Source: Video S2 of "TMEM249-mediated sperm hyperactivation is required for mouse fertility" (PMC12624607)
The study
The authors delete exons 1–5 of Tmem249 in mice with CRISPR/Cas9 and examine male fertility, sperm production, sperm movement and the sperm calcium channel CatSper, of which TMEM249 has been proposed to be a component.

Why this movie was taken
To compare the movement of sperm from the two genotypes under capacitating conditions (label: "TYH medium, capacitated"). Two panels are side by side: A, left, Tmem249+/+ sperm; B, right, Tmem249-/- sperm. The image is greyscale, with bright sperm on a dark background; no fluorescent marker is mentioned. The text cites Videos S1 and S2 together for sperm after 10 or 90 min in capacitating conditions; this one is probably the 90 min time point, but neither the caption nor the label says so. The text describes head-tethered sperm for Videos S3–S6, not for this one. No clock or scale bar is visible in the frames supplied, and the frame interval of this movie is not stated.

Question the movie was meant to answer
How do sperm of each genotype swim, and how do their flagella bend, under capacitating conditions?

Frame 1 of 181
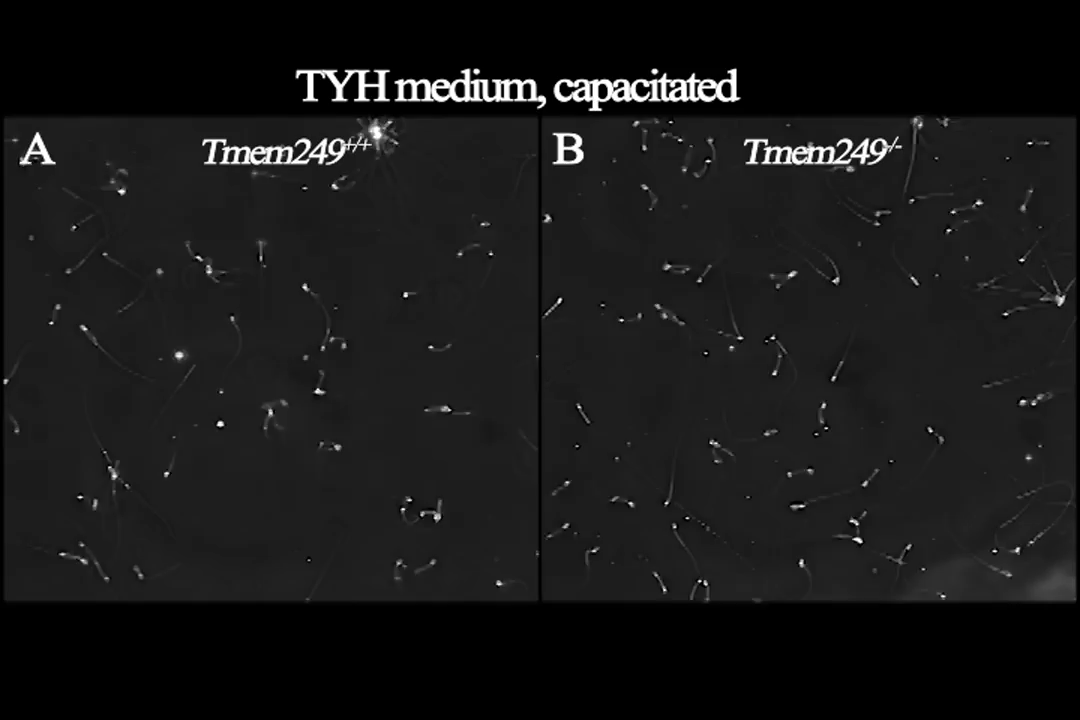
Each mouse sperm is a motor built around one flagellum: dyneins slide the microtubule doublets of the axoneme, and that sliding becomes bends that travel from the midpiece toward the tip. In other work, bicarbonate and albumin in capacitating medium raise cAMP, remove cholesterol and help make the cytoplasm more alkaline. The alkaline shift opens CatSper, a multi-subunit calcium channel arrayed along the principal piece. Calcium entry then makes the beat deeper and more asymmetric, called hyperactivation, which helps sperm detach from the oviduct and penetrate the egg coats. TMEM249 is a proposed CatSper component, so the knockout tests whether sperm still make this switch without it.

Both populations contain many separate cells, with bright heads trailing fainter flagella. Among the wild-type sperm, some flagella arc gently while others are hooked or folded back near the head; the knockout field also holds both straighter and curved tails, so one instant does not separate the genotypes. Each field also has a cluster with tails or cell bodies radiating from a common centre, probably sperm stuck together. A still shape could be one phase of a vigorous beat or a fixed bend, so motility and hyperactivation remain unjudged until the cells move.

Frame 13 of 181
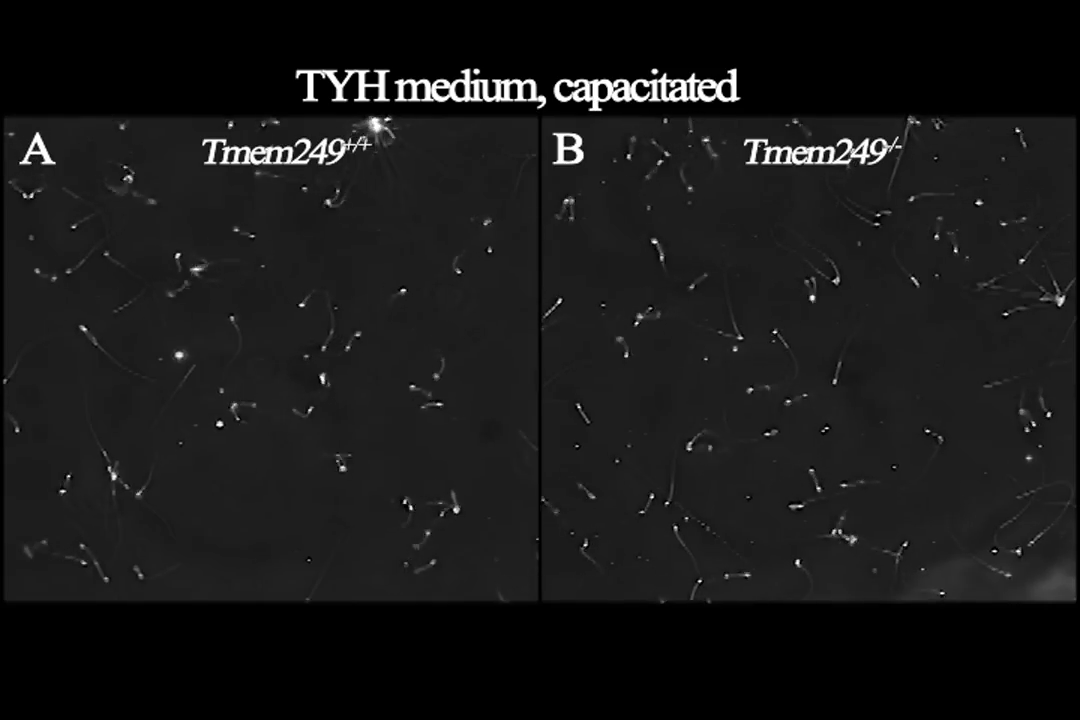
Sperm of both genotypes have working axonemes: dynein-driven bends reshape the flagella and shift many cells, so losing TMEM249 does not abolish motility. Among wild-type sperm, the cell beneath the genotype label passes between a tight hook and a flatter arc and back, yet stays near its starting place. Another curls its front through a widening arch beside a long tail that keeps its shape and probably belongs to a second, still cell. Such deep bending with little net travel fits hyperactivation but does not prove it. In the knockout, most moving sperm turn smoothly and always to the same side, each by very roughly a fifth of a turn; the one entering at the left edge does so too. A constant inequality between the two sides of the beat would steer a cell like this. Their axonemes probably still have ATP and basal cAMP signalling.

Several long, gently curved tails in both fields hold their shape, so these belong to immotile or weakly moving cells and should not be read as a beat pattern. The unknown frame interval prevents a beat frequency estimate.

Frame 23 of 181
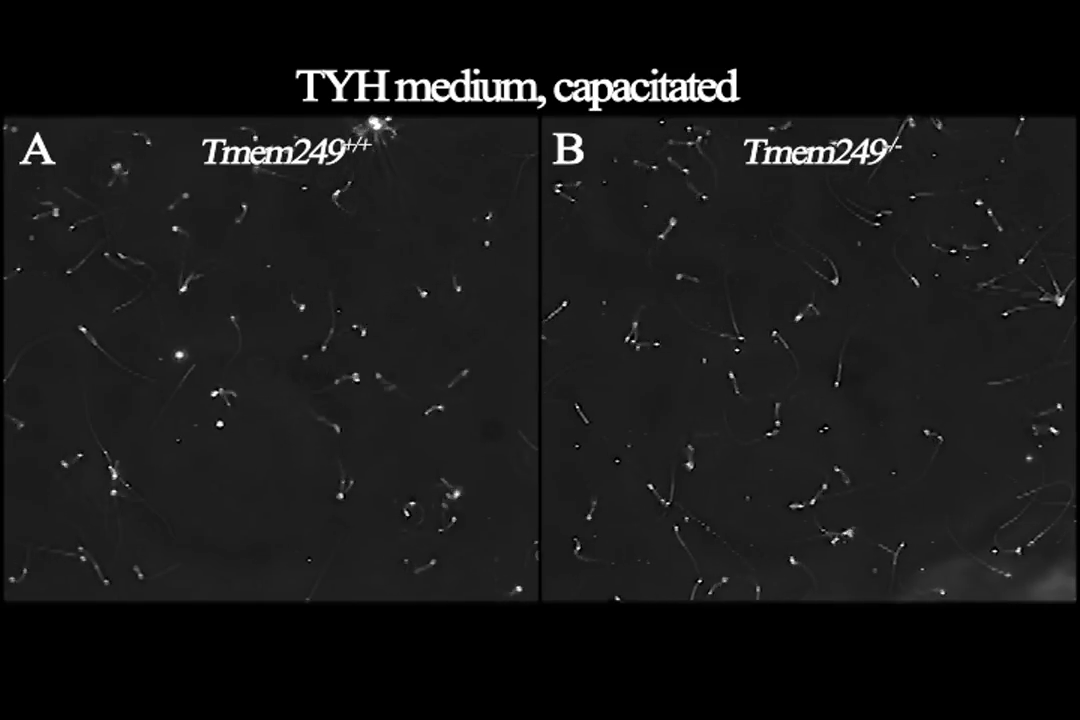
Some wild-type sperm are spending their flagellar force on turning rather than travelling. The sperm a short distance below and left of the tethered-looking cell under the label swings from roughly transverse to nearly upright, arching as it turns, yet ends close to where it began. The cell under the label opens its hook into a bend facing another way, again without leaving. The cell that was arching beside the long still tail comes free of it, so these are two sperm. Deep, unequal bends would produce this torque and poor progress, as in hyperactivation, but adhesion to glass could also hold a beating cell in place.

Knockout sperm keep turning to the side they started on, by about 65° in these ten frames, and move along their paths about as fast as wild-type cells. Some turn clockwise and others counterclockwise, so neither flow nor stage drift is carrying them round. In other work, mouse sperm that do not roll about their long axis swim in curves set by their beat asymmetry (PMC4354980), and Tmem249-null sperm do this (PMC10055175). The principal piece, where CatSper resides, is too faint in most moving cells to compare bend depth between genotypes.

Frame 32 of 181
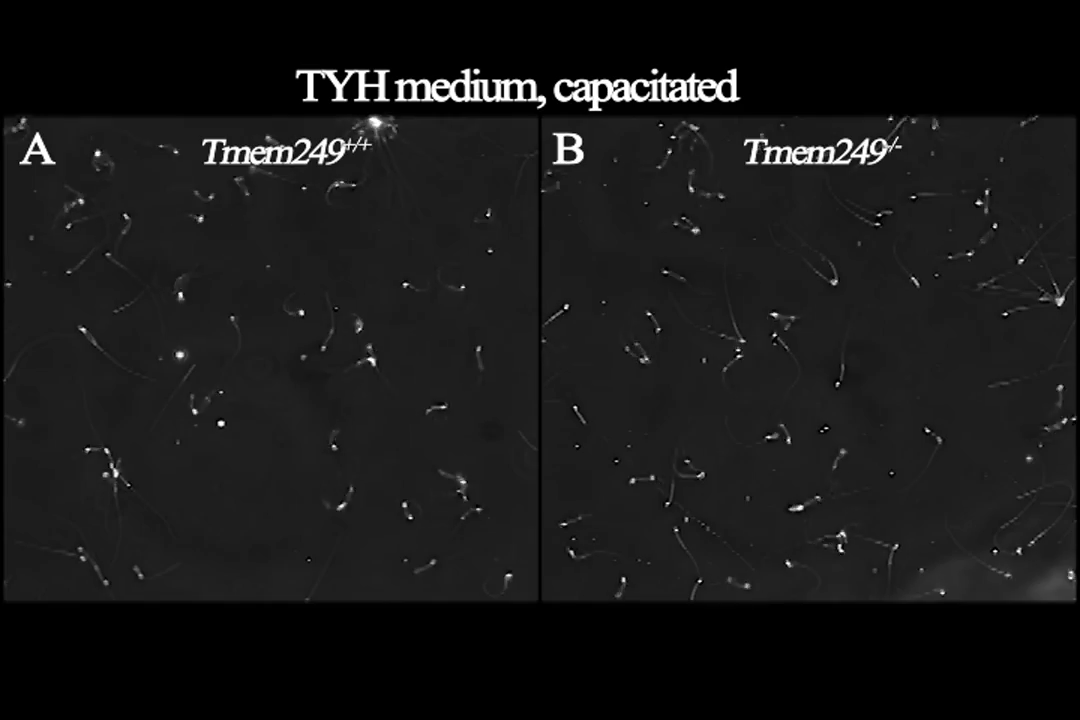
Individual wild-type sperm now show repeated deep bending, which a single fixed hook could not. The cell under the genotype label alternates between a steep hook and a flatter arc several times without leaving. Closer to the field's middle, another sperm keeps its head almost in place while its visible flagellum goes from folded to open sideways, then back to folded and upright. Dynein activity is therefore switching sides of the axoneme, with large bends near the head that mostly turn the cell. This strengthens the case for hyperactivation, although adhesion could still explain the lack of travel.

In the knockout, many sperm have now turned through about half a circle without reversing. Two neighbours in the upper left move in opposite directions because they are on opposite sides of overlapping curves; both turn clockwise, the lower one more slowly on a wider arc. Heads travel along these curves, so the cells are not pivoting around a stuck head. Their beat must favour one side, and by nearly the same amount each cycle. Low ATP or poor viability would predict slow cells, yet path speed is close to wild type. Failure to roll is the likelier cause, but rolling and calcium are not measured here.

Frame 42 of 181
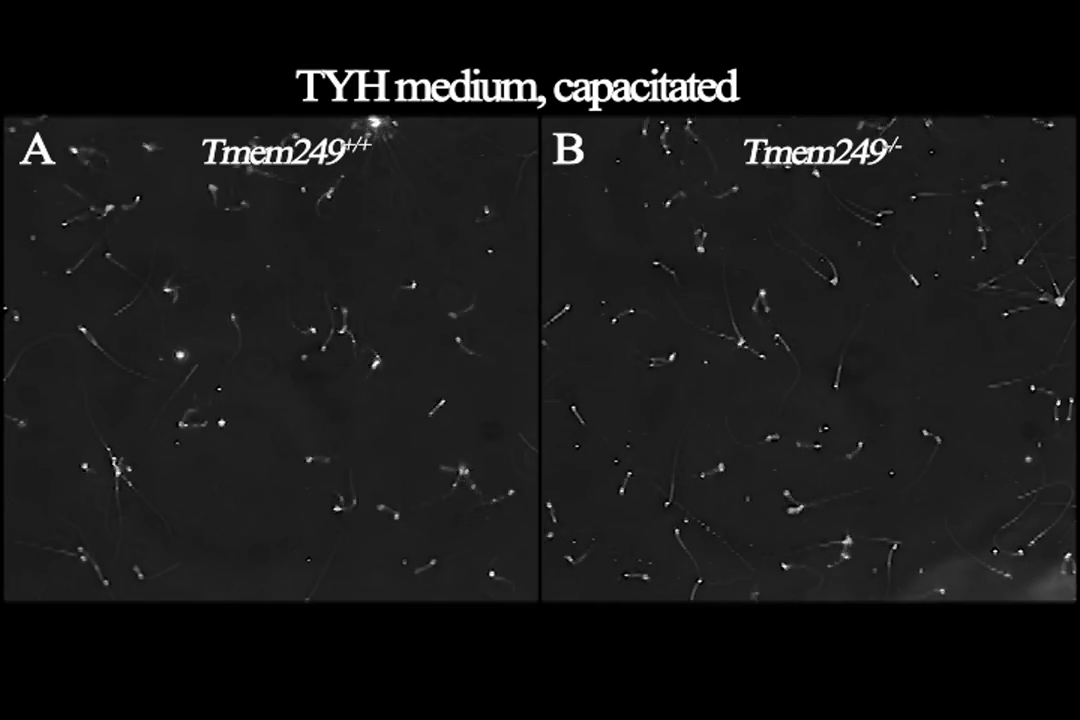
The wild-type contrast holds: several axonemes keep making deep bends that turn the cell more than they move it. Left of centre, one sperm keeps its head near the same spot while its front flagellum swings from above the head, out to the side, and then into a hook below. Below it, another alternates between an open U and a tight fold without leaving. A sliding force that strongly favours one side of the axoneme, as calcium promotes in hyperactivated sperm, would do this. Not every wild-type cell behaves this way: one in the lower right tilts slowly with a straight front segment.

In the knockout, the sperm left of centre and near the middle are not heading anywhere in particular: each is now well past half of a circular arc, turning by about 6° per frame with no change of side. Many at times show two limbs meeting in a narrow V. The limbs alternate with a single one from frame to frame, so they are probably two positions of a fast beat caught in one image and not a true deep fold. A beat that was equal on both sides would drive a straight path, so these cells have a steady, moderate asymmetry and apparently do not roll to cancel it.

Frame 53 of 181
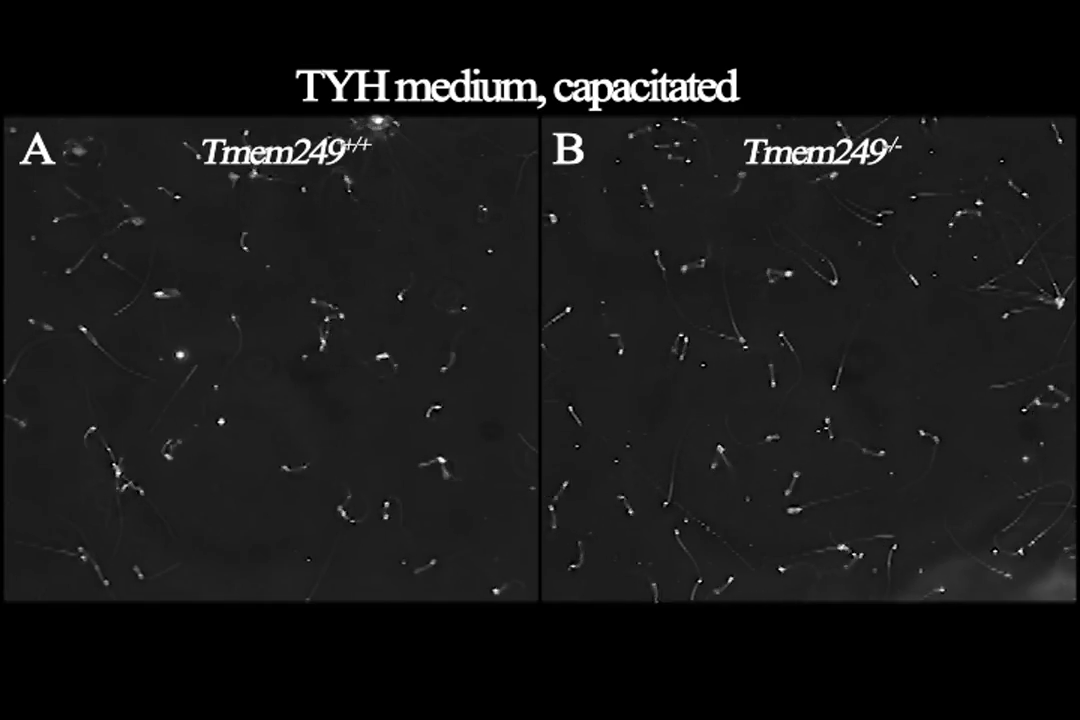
The genotypes now differ most clearly in whether each cell keeps turning the same way. Below the wild-type label, one sperm flips between lying crosswise, slanted and nearly upright, then curls into a C, while slowly moving away from the label. This cell is not anchored, so adhesion cannot explain its erratic turning. Large, unequal bends would keep changing its heading, as expected of hyperactivation. Its neighbour to the right arches and refolds almost in place, and could still be stuck.

In the knockout, most moving sperm are close to completing a full circle, and the fastest have already closed one. They keep paired limbs in a narrow V or nearly parallel as they go round, again probably beat positions superimposed in one image. The same small circle is drawn by cells scattered across the field, some clockwise and some counterclockwise, so the curvature belongs to the flagellum and not to local flow. Dyneins must be bending the flagellum more to one side by a nearly constant amount, without the large swings in bend that wild-type cells show. Loss of CatSper calcium entry could leave the beat locked in this state, but calcium itself remains unmeasured.

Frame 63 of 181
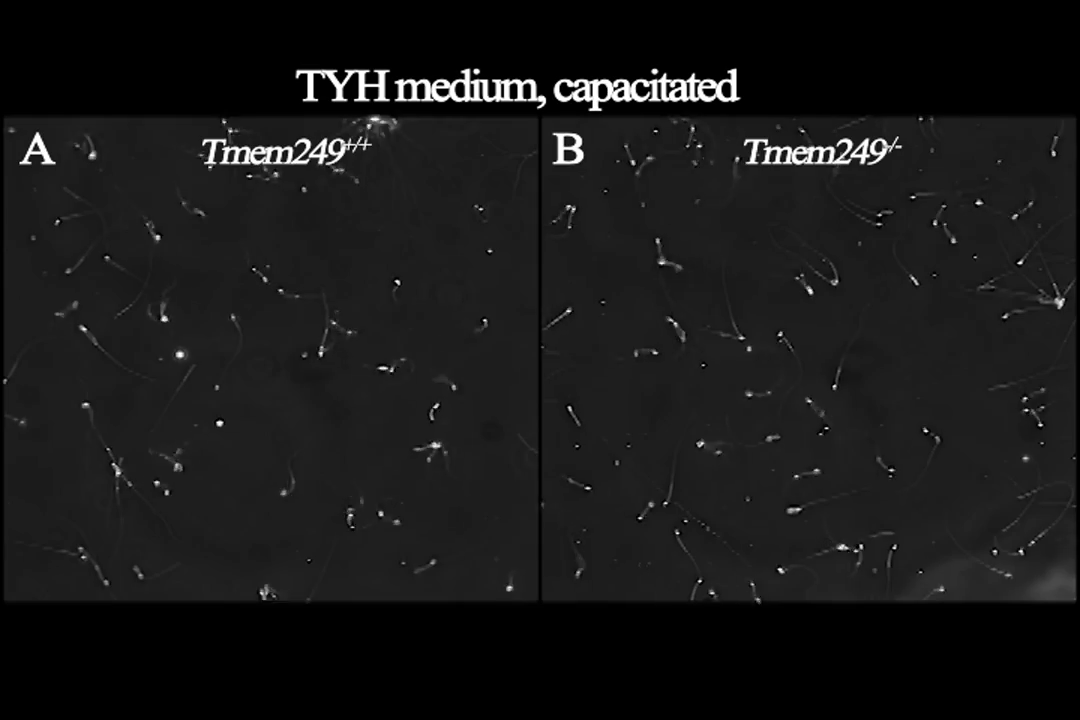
Knockout sperm are now swimming in closed circles. Most have returned to where they began, after about 57 frames, and are starting the same circle again, so the path leads nowhere despite a working axoneme. The circles are only about half as wide as a still sperm is long. In other work this path is typical of CatSper-deficient mouse sperm that cannot roll about their long axis (PMC10055175): without rolling, a one-sided beat always steers the same way. The L shape in the upper left forms where two circling knockout cells meet, so it is probably an overlap and not one deep bend.

Among wild-type sperm, the turning is irregular instead. The unanchored cell below the label straightens from its C, swings crosswise, folds into a V and reopens while still drifting toward mid-field. At lower left, another goes from folded to extended to V-shaped with its head moving little. Dyneins are making large bends and then releasing them, so these are not rigid hooks. One wild-type sperm beside the central long tail moves away fairly steadily, so hyperactivated-like motion is not universal; this may be a cell switching modes.

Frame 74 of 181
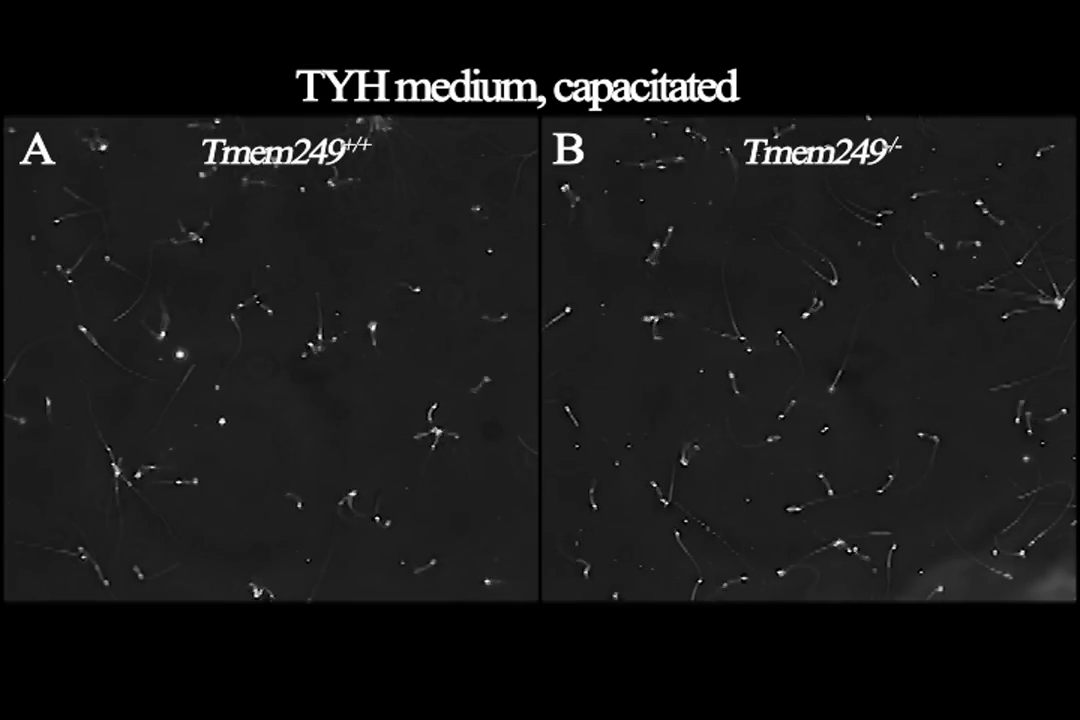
Two wild-type sperm now show that frequent changes of heading and slow travel can occur in the same cell. Right of the central long tail, one sperm swings from crosswise to upright, back to crosswise and upright again, while drifting steadily toward the labelled end of the field. Left of that tail, another folds and reopens as it drifts away from the label, then meets a second sperm, so the wide inverted V they make is overlap. The first is not anchored, so large, unequal dynein-driven bends are a better explanation than adhesion, as expected if CatSper calcium entry is supporting hyperactivation. In the radiating cluster, one limb alternates between hooked and straight, so at least one stuck cell still beats.

In the knockout, most sperm are on a second lap close over the first, still turning to the same side at about 60° per ten frames. The cell near the left edge is doing this too: it climbs the inner side of its circle with splayed limbs and is no exception to the pattern. So constant a path means that the beat asymmetry scarcely changes between laps. The T shape left of centre forms as two circling cells meet, so it is probably an overlap and not a deep bend.

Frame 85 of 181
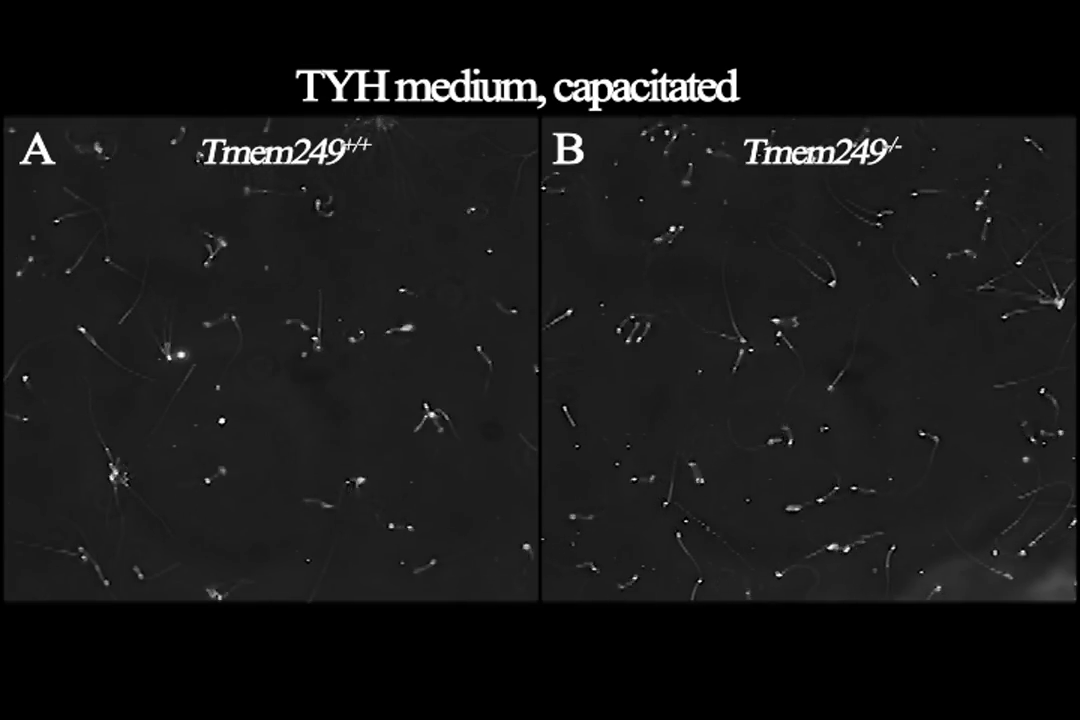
Wild-type sperm keep converting dynein sliding into deep bends that also change direction. Just right of the central long tail, one sperm curls into a tight downward-opening arch, then a hook, then a wider curve facing upward. The cell under the label goes from crosswise through a V to a compact hook while drifting slightly. Beside the bright round body, another spreads a fan of limbs from one head, probably several beat positions blurred together, so its sweep is wide. These motions fit hyperactivation. The two overlapping sperm left of the central tail part: one travels toward that tail, while the other, apparently held by its long curved tail, swings its front end from one side to the other.

In the knockout, the T left of centre resolves into parallel limbs that go round together, supporting overlapping cells on nearly the same circle. The sperm at the left edge passes out of the field, as it did about one lap earlier, so it is following a circle that the field only partly covers and is not swimming away. Each knockout axoneme therefore still delivers steady thrust, but its bias to one side goes uncorrected, as expected if the cell never rolls over; loss of CatSper calcium entry may be why.

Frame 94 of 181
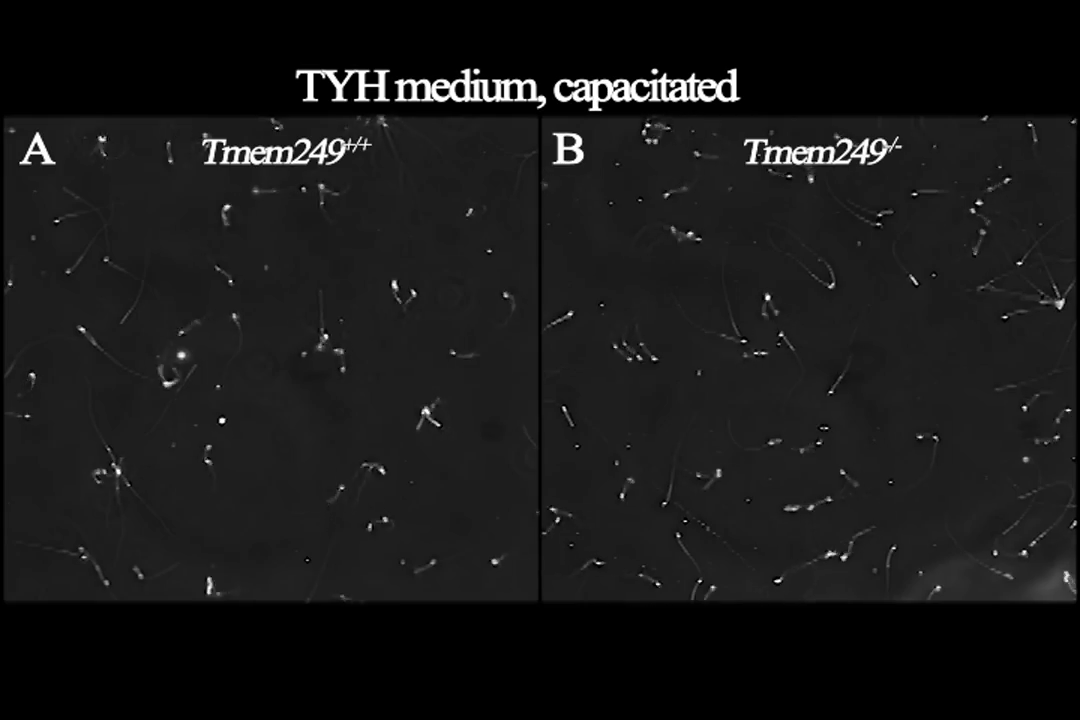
Some wild-type sperm are alternating deep bends with partial recovery, so dynein force keeps re-aiming the cell. Right of the central long tail, one sperm swings quickly from crosswise to upright, folds near its head, then opens into a wide V with modest travel. A nearer neighbour opens its curl, turns upright and ends as a hook beside the tail's base. The sperm by the bright round body alternates between fan, compact fold and deep U, showing that its wide sweep is not one fixed posture. The complex folded outline below and left of the label separates into two sperm, so its earlier shape overstated bending by a single cell.

In the knockout, circling continues at the same rate, so a mid-field sperm that goes from crosswise toward upright is following its circle. The left-hand parallel limbs tilt and splay as those cells travel round. Turning speed alone does not separate the genotypes: over ten frames wild-type cells turn nearly as much. What separates them is memory, because each knockout cell keeps turning to one side while wild-type cells often switch. A beat whose asymmetry is fixed, in a cell that does not roll, would explain the knockout pattern; CatSper calcium entry is not measured.

